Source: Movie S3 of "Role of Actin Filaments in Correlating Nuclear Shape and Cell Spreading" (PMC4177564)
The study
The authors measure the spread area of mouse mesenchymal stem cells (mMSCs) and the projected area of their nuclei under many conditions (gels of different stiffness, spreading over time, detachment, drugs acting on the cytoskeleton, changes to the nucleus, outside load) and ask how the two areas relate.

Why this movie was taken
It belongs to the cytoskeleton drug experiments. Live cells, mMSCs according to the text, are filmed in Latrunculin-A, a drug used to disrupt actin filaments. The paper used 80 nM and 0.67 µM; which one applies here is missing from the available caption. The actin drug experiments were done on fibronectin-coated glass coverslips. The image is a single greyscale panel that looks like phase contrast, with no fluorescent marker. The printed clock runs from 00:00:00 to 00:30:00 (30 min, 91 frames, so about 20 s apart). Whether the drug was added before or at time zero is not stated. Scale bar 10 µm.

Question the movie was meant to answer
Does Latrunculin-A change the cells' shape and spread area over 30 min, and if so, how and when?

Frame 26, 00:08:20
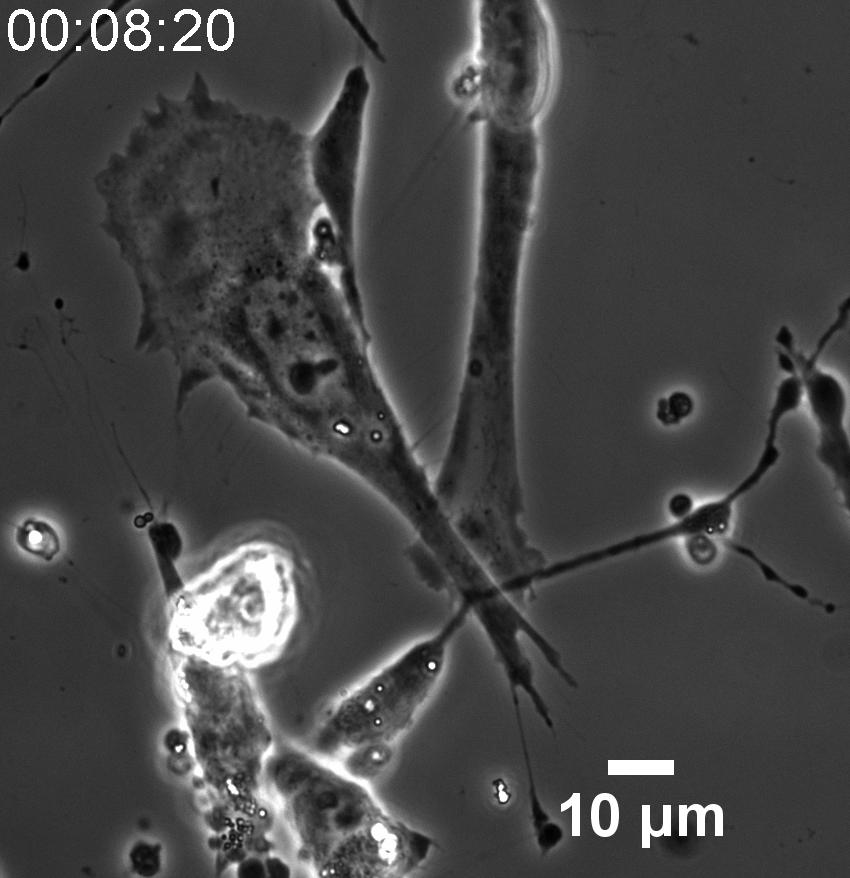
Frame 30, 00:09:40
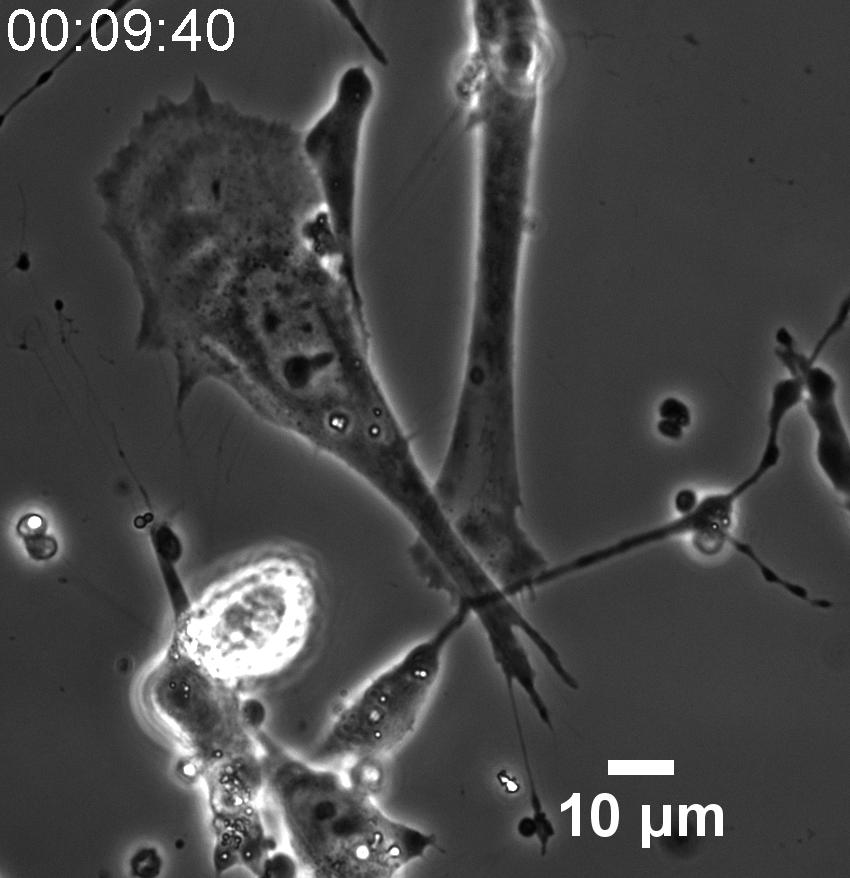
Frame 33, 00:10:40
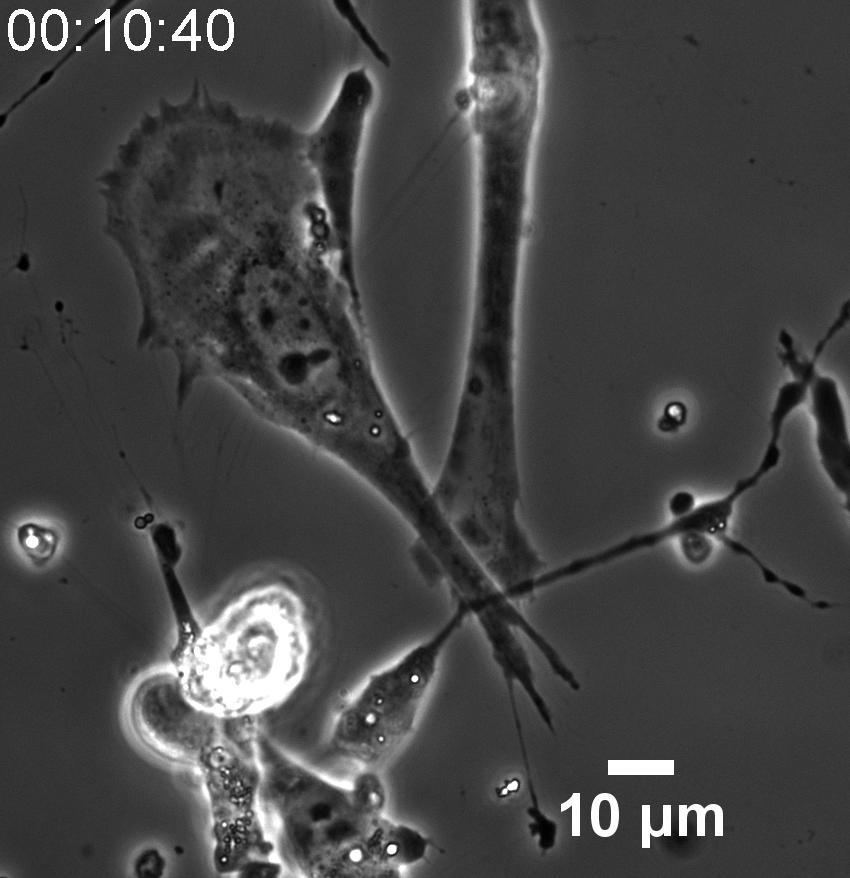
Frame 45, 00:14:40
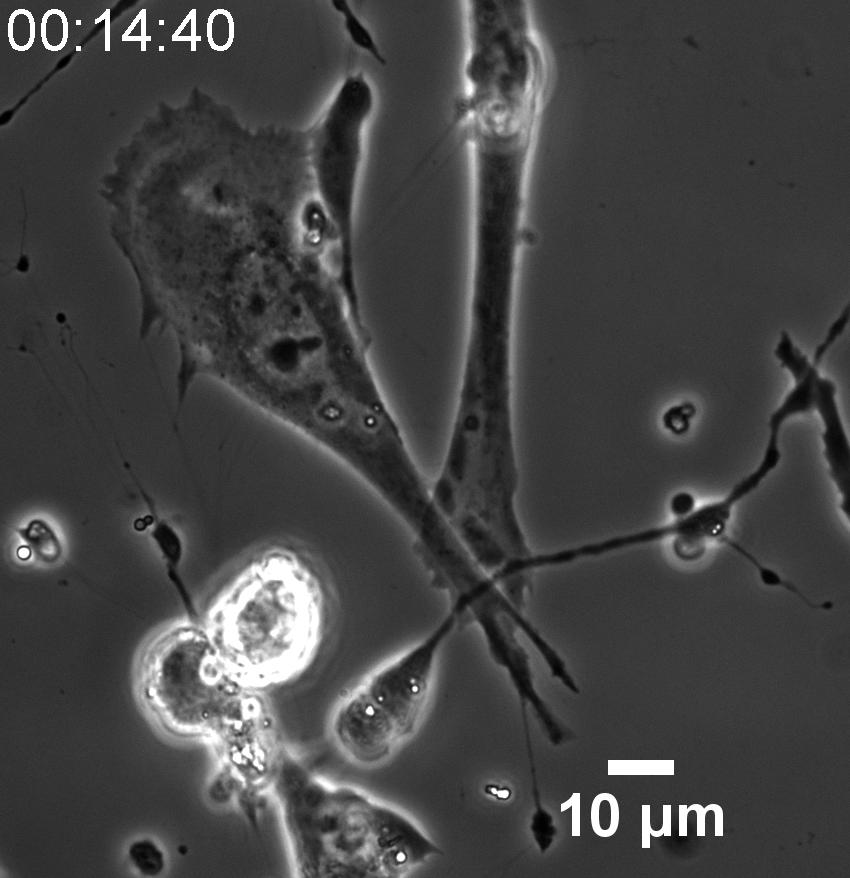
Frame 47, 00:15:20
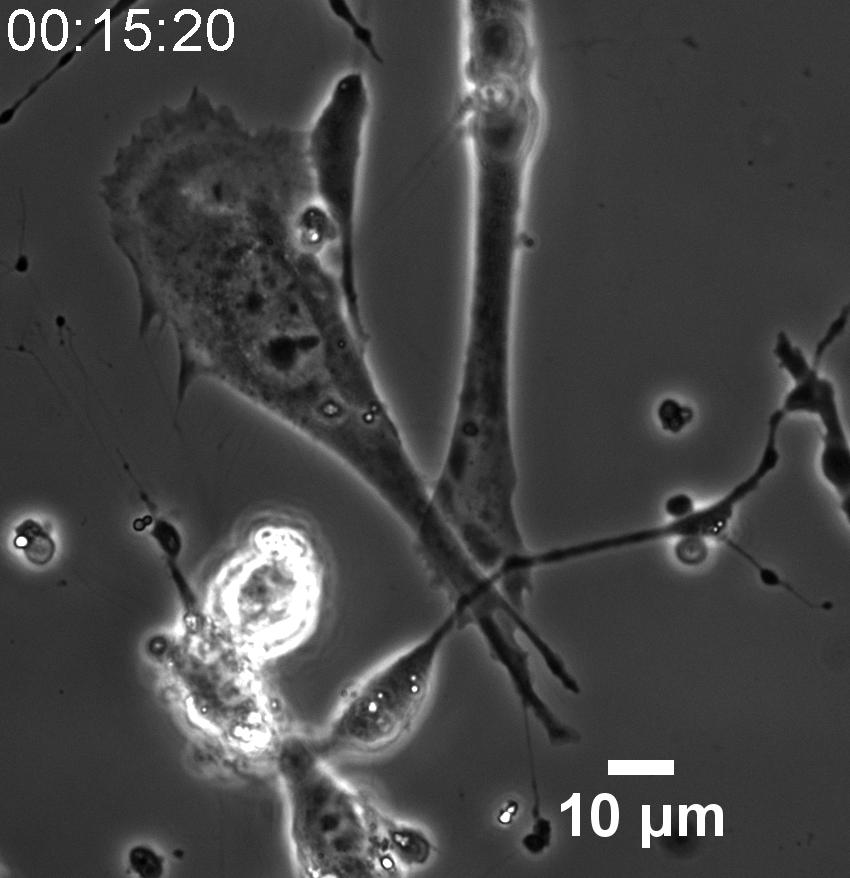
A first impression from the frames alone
The spindle's foot tends to be missing when the neighbouring cell is herniated and present when it has pulled back. The frames suggest a delayed anti-phase relation. The foot is lost around frames 33-37 while the neighbour's dome is out, and returns by frame 46-47 just as that dome empties. It fades around frames 60-67 during the next dome, is back by frame 70 when the neighbour is compact, and is gone again by the end during the last herniation. Inference: the cells may pull on each other through the junction with the bottom cell, or share cytoplasm through a bridge. The spindle's bright granules stay in its body, so bulk flow of its own granular contents into the foot is not evident. There are only about three cycles and the match is imperfect: foot and dome coexist around frame 83.

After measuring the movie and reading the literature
The spindle cell's vanishing foot is a tether
In one actin-drug-treated group of cells, a spindle cell's foot that seemed to vanish when its neighbour bulged shows as a blurred strand in all 51 frames tested, and its changes in contrast and width match the neighbour's bulging too weakly to show that the two are linked.

What cannot be tested comes first: this is one pair of cells in one movie, nobody cut the junction or traced dye, and no other movie of the paper shows latrunculin-treated tethered cells (0 of 4).

The first reader saw a spindle cell's foot go missing when its neighbour bulged and return when the neighbour pulled back. Close up, a blurred strand still joins the rounded spindle base to the shared junction during the supposed gap at frames 37-45 and the supposed fade at 60-67. It forms one track to frame 87 and exceeds empty background in 51 of 51 frames, in five separate bands along its length. One check weakens this: the strand is darker than distant background in only 4 to 35 of 51 frames, depending on the band, so bright halos contribute and the crops must carry part of the argument. At frames 88-91 the foot does become undetectable, during the last bulge, as the reader said.

Contrast and width do change. Both are lower in the first two dome periods than in the compact periods after them. Over frames 37-77 the zero-lag correlation is -0.73 for contrast and -0.72 for width, and it survives removal of focus and angle. These results favour the reader. Against them, contrast is clearly negative in only one of three cycles, width in two, and both turn positive at 78-87. When lags are searched, no detrended test passes 0.05; one undetrended width test does, at 0.045. The claimed delay is not supported.

The clearest "return" has a visible cause. Between frames 44 and 45 the neighbour's lower tail leaves the bottom; by 46 its body has drawn up, the junction has moved, and the spindle base is a wedge. That is one event seen. That the tether carried the pull is inference.

Focus or height may explain part of the variation, but the evidence is mixed: correlations with a second strand and a speck fall to 0.56 and 0.37 in the cleaner frames, and flat-cell sharpness is unrelated. The cause of the modulation remains open.

The paper reports only reduced areas, plotted as averages in Figures 5 and 6; S7 and S8 were opened but gave no image. Strands left by rounding cells are known (PMC10165398). The lost-and-regained foot is not real for frames 37-87; weak coupling in this pair is not excluded.

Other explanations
1. Repeated mechanical coupling, with bulging slackening the tether and compaction pulling it. About 0.12. For: zero-lag negative correlations at 37-77, surviving partial correction; width negative in 2 of 3 cycles, contrast clearly negative in 1 of 3; one pull seen at 44-46; foot undetectable in the final bulge. Against: sign reverses at 78-87 and no detrended lag-searched test passes 0.05.

2. Image effect only: focus, or a dark gap between two bright halos. About 0.11. For: trough-versus-background counts and shared variation with speck and second strand. Against: the strand is visible in crops in both supposed gaps, and it widens to 20-26 px at most frames 75-86.

3. Shared cytoplasm through an open bridge. About 0.02. For: the strand reaches the junction. Against: no transfer seen and granules stay in the spindle body. Phase contrast cannot test an open lumen.

4. The strand belongs to the bottom cell. Not separable here; it would still leave no lost foot.

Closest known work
Nearest opened: PMC10165398 (keyword passages). HeLa cells rounding during detachment leave retraction fibres, with cortical remodelling; Lat-B pretreatment was tested. Same: strands left as cells round. Differs: enzyme detachment, strands to the substrate, single cells.
PMC4807848 (keyword passages): excess surface stored as bleb-like protrusions on rounded cells, citing earlier work on periodically protruding cells. Differs: modelling, no tethers.
Abstract only: PMC4632591 (bleb expansion and retraction); PMC6997949 (nanotubes and bridges).
Left as possibly new: only a tether whose width and contrast vary against a neighbour's bulging, n = 1 pair, unproven. Searches found no such report.

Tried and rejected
Foot as present or absent: rejected for 37-87 (51 of 51 frames), not for 88-91. A delayed relation: best lag 0 to -2 frames; detrended lag-searched p 0.07-0.48. Whole-field defocus as sole cause: rejected on flat-cell sharpness, though a second patch of debris gave con r -0.23 to -0.33 and dome r 0.29-0.45. Second strand as focus reference: weakened, since its measure falls to about 2-6 at frames 82-87 and the correlation drops to 0.56 without them. Bottom-cell area was not measured, as the frame cuts the cell. The dome mask includes halos and some of the upper cell, so areas are relative. Ridge search angles were guided by hand. Strand not scored before frame 33.

